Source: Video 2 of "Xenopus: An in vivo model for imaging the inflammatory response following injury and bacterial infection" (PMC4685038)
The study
The authors use transgenic Xenopus laevis tadpoles with fluorescent myeloid cells (granulocytes and macrophages) to film how these cells look and move in living tissue, in intact larvae and after sterile or infected wounds.

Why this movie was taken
It belongs to the basic description of labelled myeloid cells in the larva, here in and around a blood vessel. A lurp1:GFP larva is filmed at a capillary after a short exposure to UV light, used to cause local damage. Green is GFP, expressed in most, but not all, myeloid cells; this line alone does not separate granulocytes from macrophages. Grey is transmitted light, merged with the GFP. Single panel. In the paper's confocal movies, fluorescence is generally a z-projection and transmitted light the best-focused plane. The printed clock runs from 0 to 89 min; with about 90 distinct frames, this suggests roughly 1 min per frame. Scale bar 50 µm. The exact exposed area, the UV dose and the delay before 0 min are not stated.

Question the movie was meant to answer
What do GFP-labelled cells inside and outside the vessel do after the UV exposure, and do their number, position and shape change over time?

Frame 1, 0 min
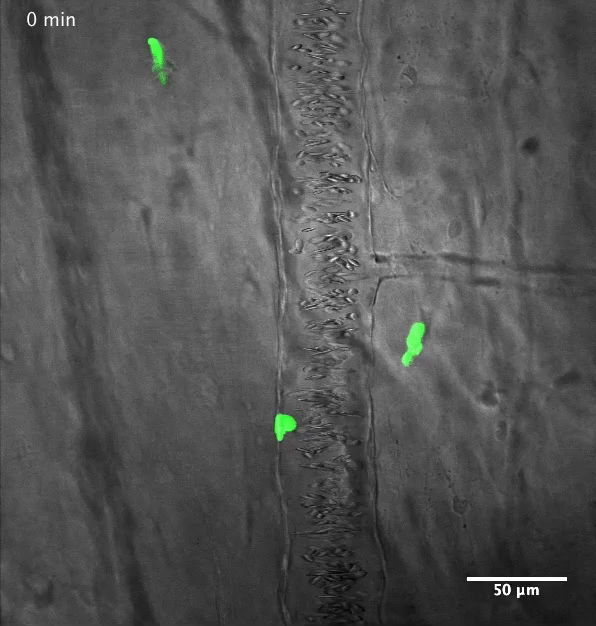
The system is a perfused vessel in a living tadpole and the myeloid cells that patrol its lumen and the surrounding connective tissue. A thin endothelium, visible as a fine line on each side, encloses a lumen about 45 µm wide, wide for a capillary, and a narrow side branch joins it. Blood is evidently flowing: the erythrocytes look sliced and smeared, as fast-moving cells do in a scanned image, and they fill the core of the stream, leaving a clearer plasma layer along the walls.

In other vertebrates, damaged tissue releases signals that make nearby endothelium adhesive. Leukocytes then slow, roll, arrest through integrins, crawl and squeeze out between or through endothelial cells. The UV exposure probes whether such a response occurs here. Adhesion alone will not prove one: in the same study's film of another larval vessel, with no injury mentioned, such cells already roll and arrest.

At 0 min recruitment looks sparse. One lurp1:GFP cell sits at the wall, its base flattened along the endothelium and its rounded body bulging into the lumen, which suggests firm adhesion against flow, although the projection cannot exclude a cell lying over the wall. Two more lie outside, elongated to about 20 µm and probably migrating. Whether these are residents or earlier emigrants is unknown, as is whether any are granulocytes or macrophages; unlabelled myeloid cells may also be present.

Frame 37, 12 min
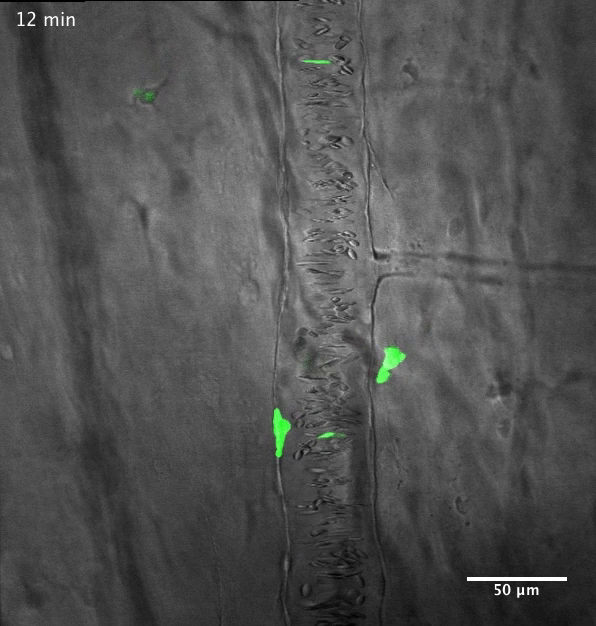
Myeloid cells are now meeting the vessel wall from both sides. The cell adhering at the wall holds its place against the flow but spreads, from about 13 to 24 µm long. It extends first one way along the endothelium, then the other, while its bulge into the lumen shrinks. Following the endothelial line so closely supports true adhesion, probably integrin-based spreading before crawling or exit, but I see no crossing.

Other GFP cells sweep past, caught as thin streaks. One rounded cell holds mid-vessel from about 2 to 6 min, then fades, so it probably arrested on the near or far wall before flattening or leaving the imaged depth.

The nearby tissue cell crawls about 18 µm to the vessel in the first 6 min, at a fairly even 3 µm/min, then stays beside it, reshaping its protrusions. This inward movement suggests attraction or patrolling rather than departure from the vessel. The distant cell also migrates. Its dimming probably reflects a change in depth, since its outline persists and other cells stay bright.

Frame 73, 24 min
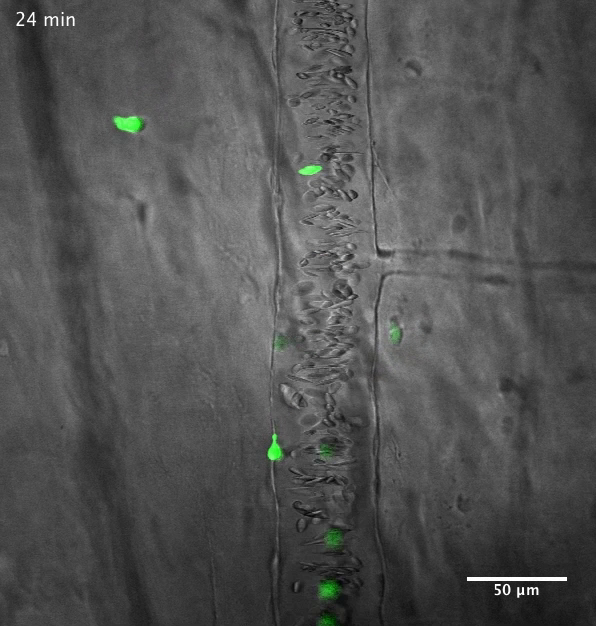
The wall-bound myeloid cell changes from spreading to contracting. Its bulge into the lumen disappears by about 16–18 min, a waist forms, and the end facing the branch draws into a thin tail as the body gathers at the other end. It shortens from about 24 to 13 µm, probably as myosin retracts its rear. The body now straddles the endothelial line, consistent with crawling or early diapedesis; exit is not shown.

Blood seems to be slowing: beyond the branch the erythrocytes become less smeared from about 17 min, while the lumen below the branch widens from about 47 to 52 µm. Rounded, dim GFP bodies begin to appear there among the streaks. Of the file at 24 min, at least one has kept its place for a minute or more, so these are probably arrested on an out-of-focus wall rather than rolling. A faint cell, perhaps the earlier arrested one, creeps about 12 µm toward the wall.

The perivascular cell lets go of the vessel, rounds up, dims and moves about 15 µm along it toward the branch, so its contact was transient, favouring patrolling. The distant cell migrates about 16 µm and brightens within minutes, too fast for new GFP synthesis, supporting a depth change.

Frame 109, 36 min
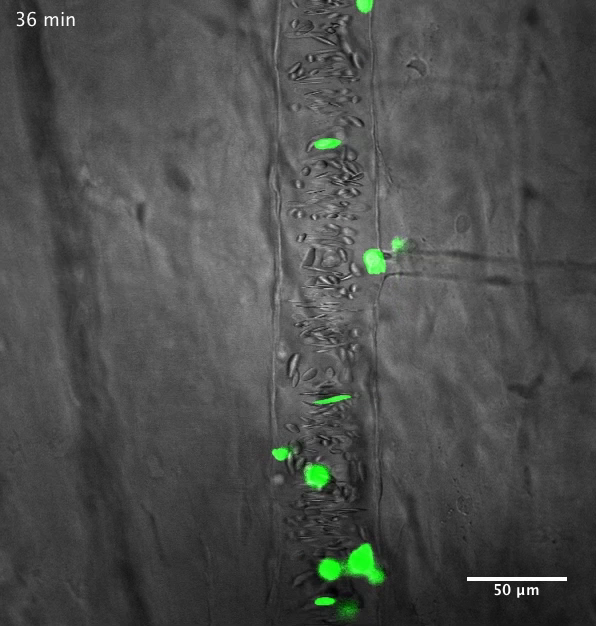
Adhesion of myeloid cells to the endothelium is becoming more prominent while the blood flows slowly. Beyond the branch the erythrocytes are at their least smeared at 25–36 min, and the lumen below the branch is widest, about 54 µm; both would spare weak bonds. One group of lurp1:GFP cells holds its place near the branch-side wall from 30 to 36 min, changing shape, so these cells have arrested. Other rounded cells appear along the same margin, consistent with rolling. In mice, P-selectin mobilised within minutes supports rolling (PMC4396399); something similar probably operates here. Recruitment cannot be counted, however: lumenal cells brighten between 28 and 30 min as the distant tissue cell loses its GFP but not its outline, suggesting a depth shift. The file of spots seen at 24 min stays nearly fixed through 28 min, so these were separate adherent cells.

The original wall-bound cell loses its tail by 30 min, briefly extends the opposite way, then rounds up mainly on the lumenal side, weakening the case for diapedesis. The perivascular cell crawls about 45 µm and passes over or under the side branch, its outline crossing both branch walls, to reach the far side by 36 min. A rounded cell sits at the branch opening from 35 min; guidance between them is unproven.

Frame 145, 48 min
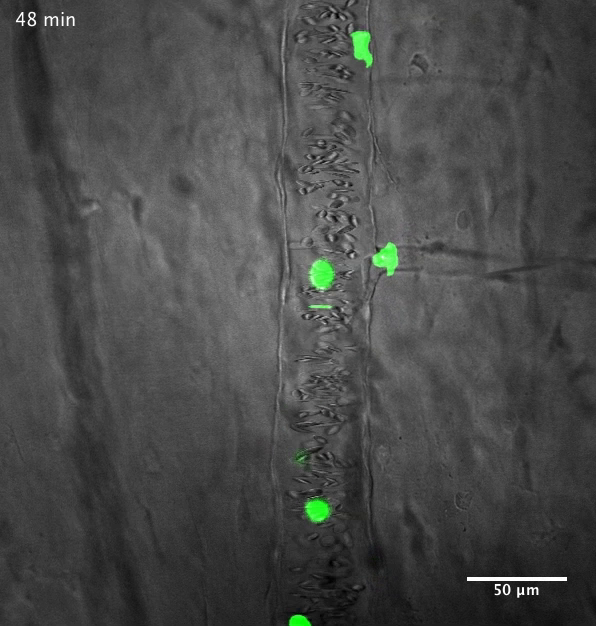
Adhesion to this vessel now looks mixed: some myeloid cells let go within a minute while others hold or crawl. Blood probably speeds up, since erythrocytes beyond the branch become smeared again at 37 min and the lumen below it narrows from about 54 to 49 µm. A clump nearly 50 µm long touches the branch-side wall at 43 min, a pair sits near there at 44, and neither is there by 46, as expected if integrin bonds are not stabilised. By contrast, one lurp1:GFP cell from the arrested group stays fixed at that wall and fades in place at 45–48 min, more like a depth change than detachment. Beyond the branch, a wall cell crawls about 17 µm toward it from 40 to 48 min, changing from slender to lobed.

The rounded cell at the branch opening reshapes, sends out angular protrusions and shifts about 6 µm into the mouth. It may be entering the branch or beginning to exit; the projection cannot say. The perivascular cell beyond it fades by about 42 min.

The original wall cell dims and shifts about 9 µm lumenward, then stays there as a faint spot. It has probably crawled round the curved wall out of focus, still attached, further weakening the case for diapedesis.

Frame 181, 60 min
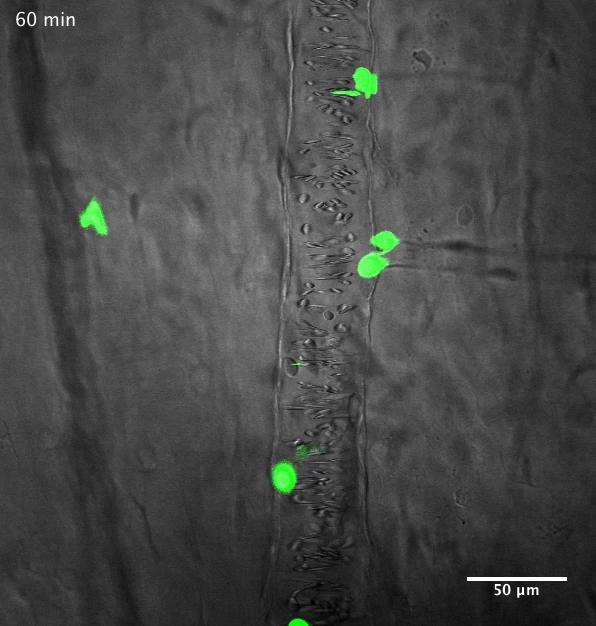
Myeloid cells are probing the endothelium in a brief wave: most pass, but several hold for minutes before leaving. Rounded lurp1:GFP cells crowd the lumen at 49–52 min while erythrocytes keep streaming. One mid-vessel body shifts only about 20 µm between 50 and 55 min, at roughly 4 µm/min, to the branch-side wall. If it is one cell, that is arrest and crawling on the near or far wall, not rolling. Another holds at the branch-side wall from about 51 to 53 min. Both places are empty by 57 min, so these attachments are still reversible. By 60 min another cell sits on the wall opposite the branch.

The cell on the branch-side wall beyond the branch crawls about 16 µm by 54 min, then stops and reshapes. The faint lumenal cell, probably the original wall cell, stays fixed throughout, attached to an out-of-focus wall. At the branch mouth, the resident cell rounds up and shifts about 7 µm to the corner away from the crowded segment, partly overlying the branch wall; a second cell lodges beside it by 58 min. Disturbed flow or local attraction could favour this site.

The distant tissue cell regains GFP from 52 min, first in spots and then as a whole shape-changing cell, as if moving back into the imaged depth.

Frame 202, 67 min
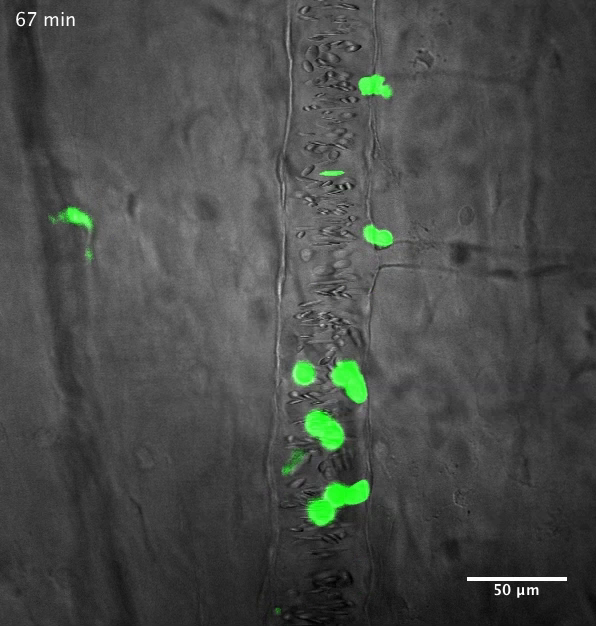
Adhesion is rising again in the vessel segment where myeloid cells gathered earlier, and this wave holds better. About seven rounded lurp1:GFP bodies crowd the lumen at 67 min, against one bright cell in mid-segment at 60 min. One wall cell holds from 63 min and its neighbour from 64 min, while a pair holds from 66 min. This suggests arrest, probably on the wall above or below where cells look mid-stream. Others appear and leave within a minute or two, so tethering remains reversible. The cell lodged at the branch mouth by 58 min comes off at 63 min; it, or a similar cell, lingers at the wall just below until 66 min. Its neighbour straddles the corner, one lobe in the lumen and one beyond the wall line.

The cell on the branch-side wall shifts steadily outward by about 5 µm, and its lobes now reach some 10 µm beyond the endothelial line. This is the best candidate yet for diapedesis, although the projection could disguise crawling over the wall.

The distant tissue cell goes from compact to arched, with thin processes in two directions, probably probing the matrix.

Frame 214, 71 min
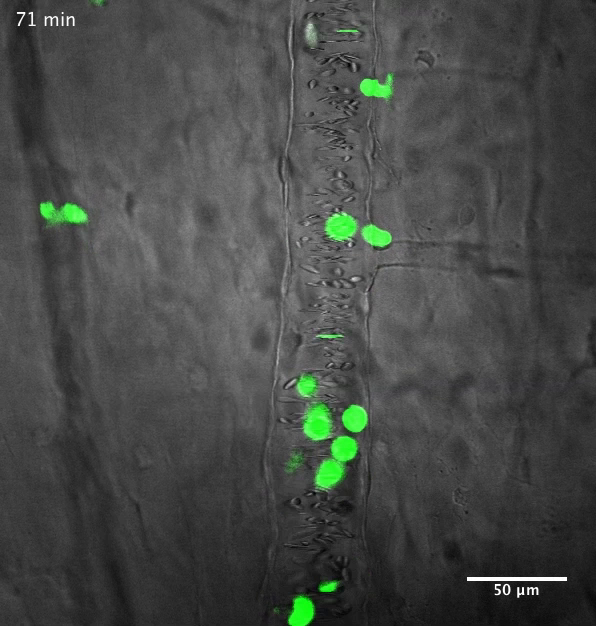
Adhesion in the crowded segment holds near a steady number while some myeloid cells exchange and others stay. About six or seven lurp1:GFP bodies occupy it at both ends of the interval, but the pair near the branch-side wall at 67 min is gone by 68 min, and a cell on the opposite wall holds from 68 to 70 min, then leaves.

A few cells are firmly attached. One shifts about 6 µm away from the branch by 69 min and stops, while its neighbour and the faint cell keep their places; the first two have been there since 66 min. Another appears to creep steadily the other way, roughly 18 µm at 4–5 µm/min. In the same study's film of another vessel, rollers cover several µm or more each second, so this is active crawling, probably with integrins gripping endothelium, rather than rolling or passive drift.

The diapedesis candidate now has a rounded lumenal part and an outer lobe with a thin process, suggestive of straddling the endothelium, but its outer reach stays near 10 µm, so exit has not progressed.

The distant tissue cell loses its long process and extends a new lobe away from the vessel, giving no sign of recruitment toward it. A second tissue cell edges into view at 71 min, farther along the same side.

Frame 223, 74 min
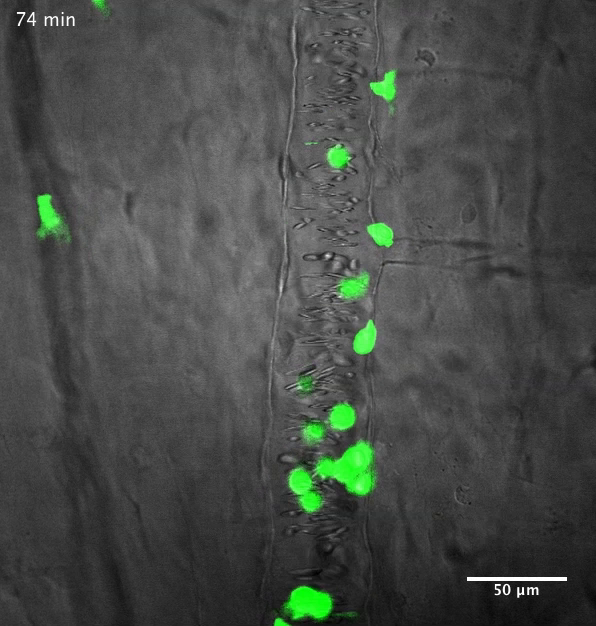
The diapedesis candidate now looks as if it is moving its body across the endothelium. Its rounded lumenal part shrinks steadily from about 8 to 3 µm while its outer edge advances only 1–2 µm, leaving most of the cell outside the line, lobed and irregular, with no loss of area. This suggests contents being drawn through a gap, probably by actomyosin, so exit, stalled in my last note, has resumed. It is unfinished, and crawling over the wall would look similar.

Adhesion in the crowded segment fluctuates more than "steady number" implied: about four lurp1:GFP bodies remain at 72 min, then about eight at 73–74 min. Two mid-stream cells hold throughout, dimming as they do, perhaps by flattening or moving round the wall, and a pair stays near the opposite wall from 73 min. The faint cell that had been fixed since about 48 min is lost from view by 74 min. A new cell on the branch-side wall tapers toward the branch, perhaps a flow-stretched tether or a protrusion. Two cells opposite the branch at 72 min are gone a minute later.

The distant tissue cell retracts its vessel-facing lobe and gathers away from the vessel. The second tissue cell stays at the edge of view.

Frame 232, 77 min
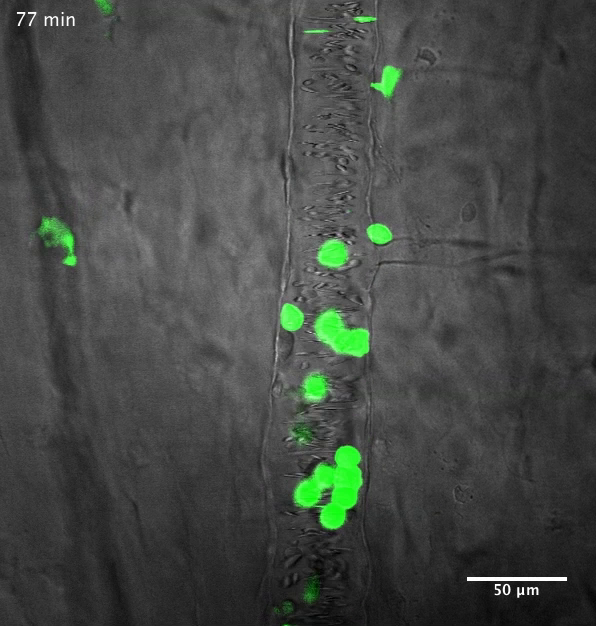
Myeloid cells are now gathering against one another as well as against the endothelium. In the crowded segment, six rounded lurp1:GFP bodies form a touching chain at 77 min. The arrangement changes every minute, so the cluster persists while its members roll, shuffle or exchange. Captured leukocytes can catch others elsewhere, and that may happen here, although overlap in projection would look similar. One dim cell, bright and round a few minutes ago, stays almost fixed throughout.

The tapered cell supports the tether idea: at 75 min its body leans into the lumen while a point still touches the branch-side wall. By 76 min a rounded cell, probably the same one, sits there with a partner, and the pair holds as the wall-side cell flattens. Another lands on the opposite wall by 77 min.

The diapedesis candidate now lies almost wholly outside, touching the endothelial line by a narrow tip, while its outer reach grows to about 15 µm. Exit looks nearly complete, though not proven. The branch-mouth cell has drawn in its lumenal lobe and rounds up at the corner, mostly beyond the wall line, so it could be leaving too, or lying over the junction.

The distant tissue cell migrates about 12 µm, mainly parallel to the vessel, behind a thin, knobbed process.

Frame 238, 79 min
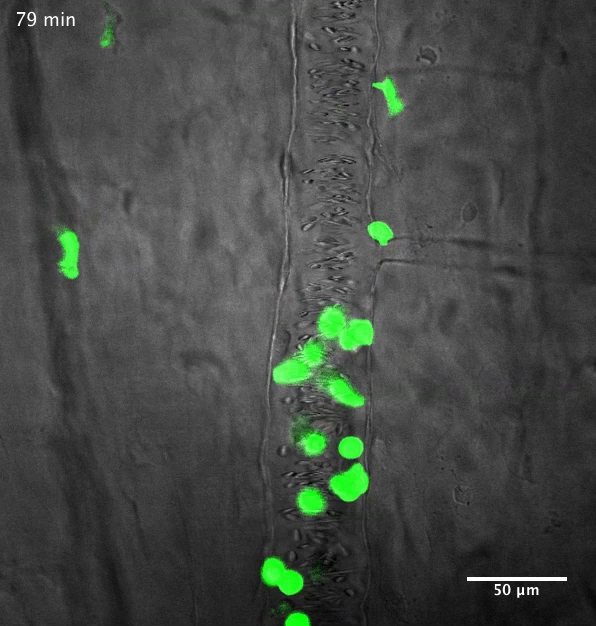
Contact between the myeloid cells proves brief, while retention in the vessel segment below the branch continues. The touching chain of lurp1:GFP cells breaks into separate bodies by 78 min, so my "persisting cluster" was a transient encounter. Yet roughly a dozen bodies still occupy this segment, whereas on the other side of the branch lumenal cells only flash past as streaks. This points to locally adhesive endothelium or gentler flow. One mid-lumen cell and the dim cell hold their places as neighbours exchange. By 79 min two cells have elongated, each with one end at a wall, suggesting tethering, flow stretching or early spreading.

The diapedesis candidate swings its body toward the branch and stretches to about 22 µm, but its narrow tip still meets the endothelium. It probably has polarised to crawl while its rear remains anchored; in mice, the rear of an emigrating neutrophil can stay trapped at the vessel wall after the body is out (PMC10431918). Complete exit is still unproven.

The distant tissue cell's body fills its leading process as its rear fades, consistent with amoeboid advance along the vessel's axis.

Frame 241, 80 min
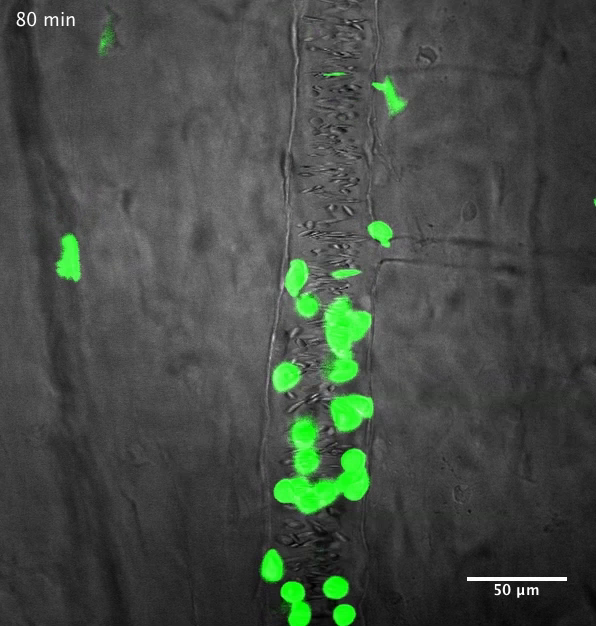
Capture of myeloid cells in the segment below the branch rises sharply, from about a dozen lurp1:GFP bodies to about twenty in one minute. That is far too fast for division or new GFP expression, so cells must be arriving in the blood. Streaks on both sides of the branch mouth show others still passing, though a slow cell sampled in several z-slices could inflate the count.

Occupancy now extends up to the wall opposite the branch. Cells touch in clumps, one spanning most of the lumen, so already tethered cells may be slowing or catching newcomers. Erythrocytes still thread between them, so flow is not blocked. Two cells near the branch-side wall roughly hold their places, while the elongated cell on the opposite wall rounds up, so it was not committed to spreading.

The diapedesis candidate widens its far end but keeps its narrow tip at the endothelium; exit remains unproven. The distant tissue cell broadens with little advance.

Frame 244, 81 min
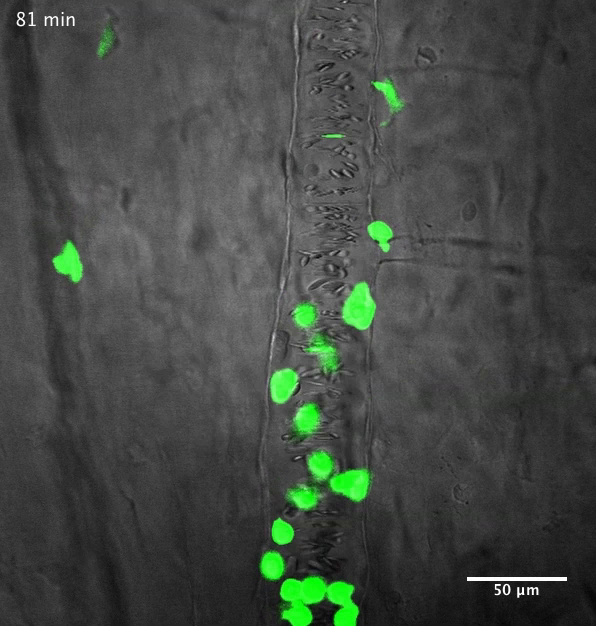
Many of the myeloid cells captured in the last wave are already letting go. The segment below the branch falls from about twenty lurp1:GFP bodies to about fifteen, and its largest clumps, including the one spanning most of the lumen, break up. Clumping therefore did not commit these cells to arrest, as expected if selectin-like tethers fail before integrins stabilise. The elongated cell opposite the branch also leaves.

Some cells do grip the endothelium. One on that opposite wall moves only about 4 µm along it, and another further from the branch rounds up in place. A wedge-shaped cell keeps its broad side against the branch-side wall. Nearer the branch, a large angular body about 24 µm long appears, probably a member of the dispersed clump spreading, though two overlapping cells are possible.

The diapedesis candidate narrows its far end and extends a fine process toward the branch, but its tip stays at the endothelium, so exit remains unproven. The distant tissue cell shortens and reshapes its lobes with little travel.

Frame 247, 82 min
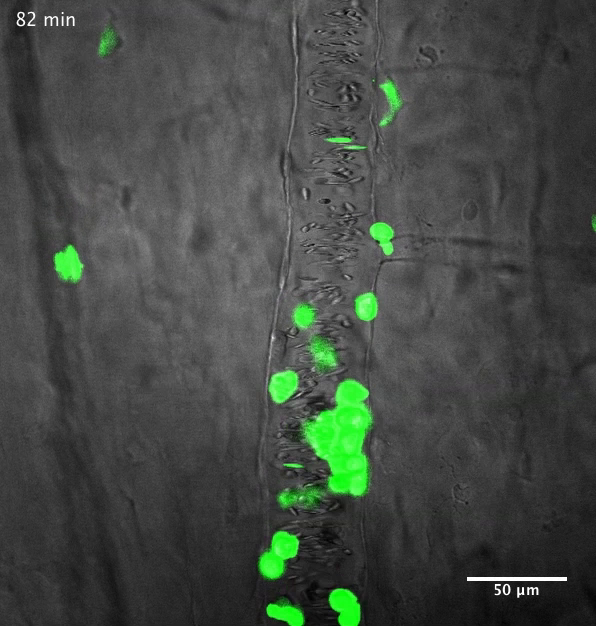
Myeloid cells are packing together against the branch-side wall. About seven or eight lurp1:GFP bodies now form a clump nearly 60 µm long, where a minute ago only the wedge-shaped cell and a few separate neighbours lay. The wedge cell's position forms one end, so it may have acted as an anchor, catching nearby rollers and new arrivals; their rounded outlines suggest capture without spreading. Erythrocytes still pass along the clump's free side. On the opposite wall, one cell holds and a pair further from the branch comes into contact.

The large angular body is replaced by a compact cell about 14 µm long, so my spreading interpretation looks doubtful: a partner may have left, or the cell may have contracted.

The diapedesis candidate has lost its visible tip contact and curves outside the vessel, leaving only a GFP speck near the endothelium. This is the strongest evidence yet for completed exit, probably by rear release, though a thin, dim tether could remain.

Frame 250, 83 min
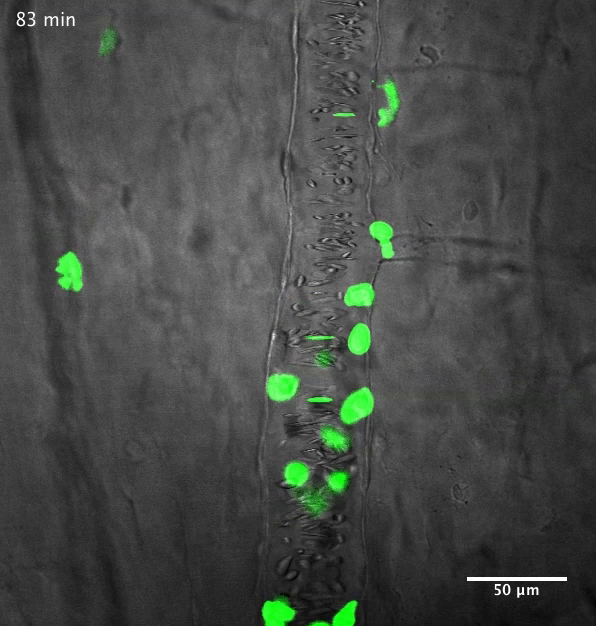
The myeloid clump on the branch-side wall has come apart within a minute, so its members were captured but never firmly attached. Of its seven or eight lurp1:GFP bodies, only one oval cell, nearly 20 µm long, remains at that wall. It may be the anchor, but its identity is uncertain. The pair near the opposite wall has gone too, and the segment falls from about seventeen bodies to about twelve. Flow probably broke tethers before integrins stabilised; three streaks show cells still passing freely.

Adhesion persists selectively: the cell on the opposite wall and the dim mid-lumen cell hold their places. Near the branch, one compact cell becomes two along the wall, so another has probably been captured. At the branch mouth, the resident cell's narrow lobe lengthens slightly.

The diapedesis candidate again sends a thin process almost to the GFP speck at the endothelium. I therefore overstated the case for rear release: a dim tether may have persisted, or the cell may be probing back. Its body remains outside.

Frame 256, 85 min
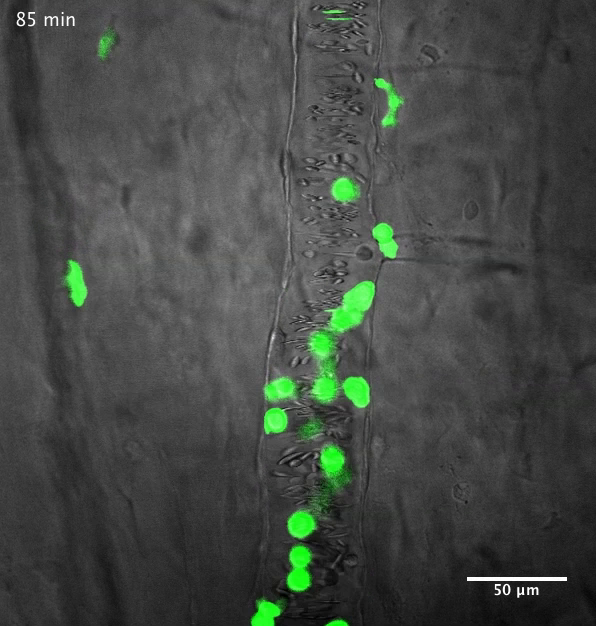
Capture of myeloid cells rises again below the branch, from about twelve to about seventeen lurp1:GFP bodies in two minutes, but the surge again comes mainly from turnover. On the wall opposite the branch, a pear-shaped cell appears at 84 min and is gone a minute later. Its point, like that of the earlier tapered cell, faces away from the crowded segment; if these are trailing tethers, blood probably flows from beyond the branch into it. The file of three cells farther along could be one slow roller caught in successive z-slices.

Firmer adhesion continues, with movement. The opposite-wall cell keeps its place to 84 min; at 85 min a blurred body, perhaps two, lies there while a sharp rounded cell sits about 16 µm farther from the branch. Either the cell has dimmed in place beside a newcomer, or it has moved. The oval branch-side cell shifts about 7 µm as a partner joins and leaves. A rounded cell also lingers beyond the branch for a minute, so slowing is not confined to the crowded segment.

The diapedesis candidate refills its thin process into a knob at the endothelium as its body thins, favouring persistent contact or renewed probing over clean rear release. The distant tissue cell loses its lobes, elongates and advances about 7 µm.

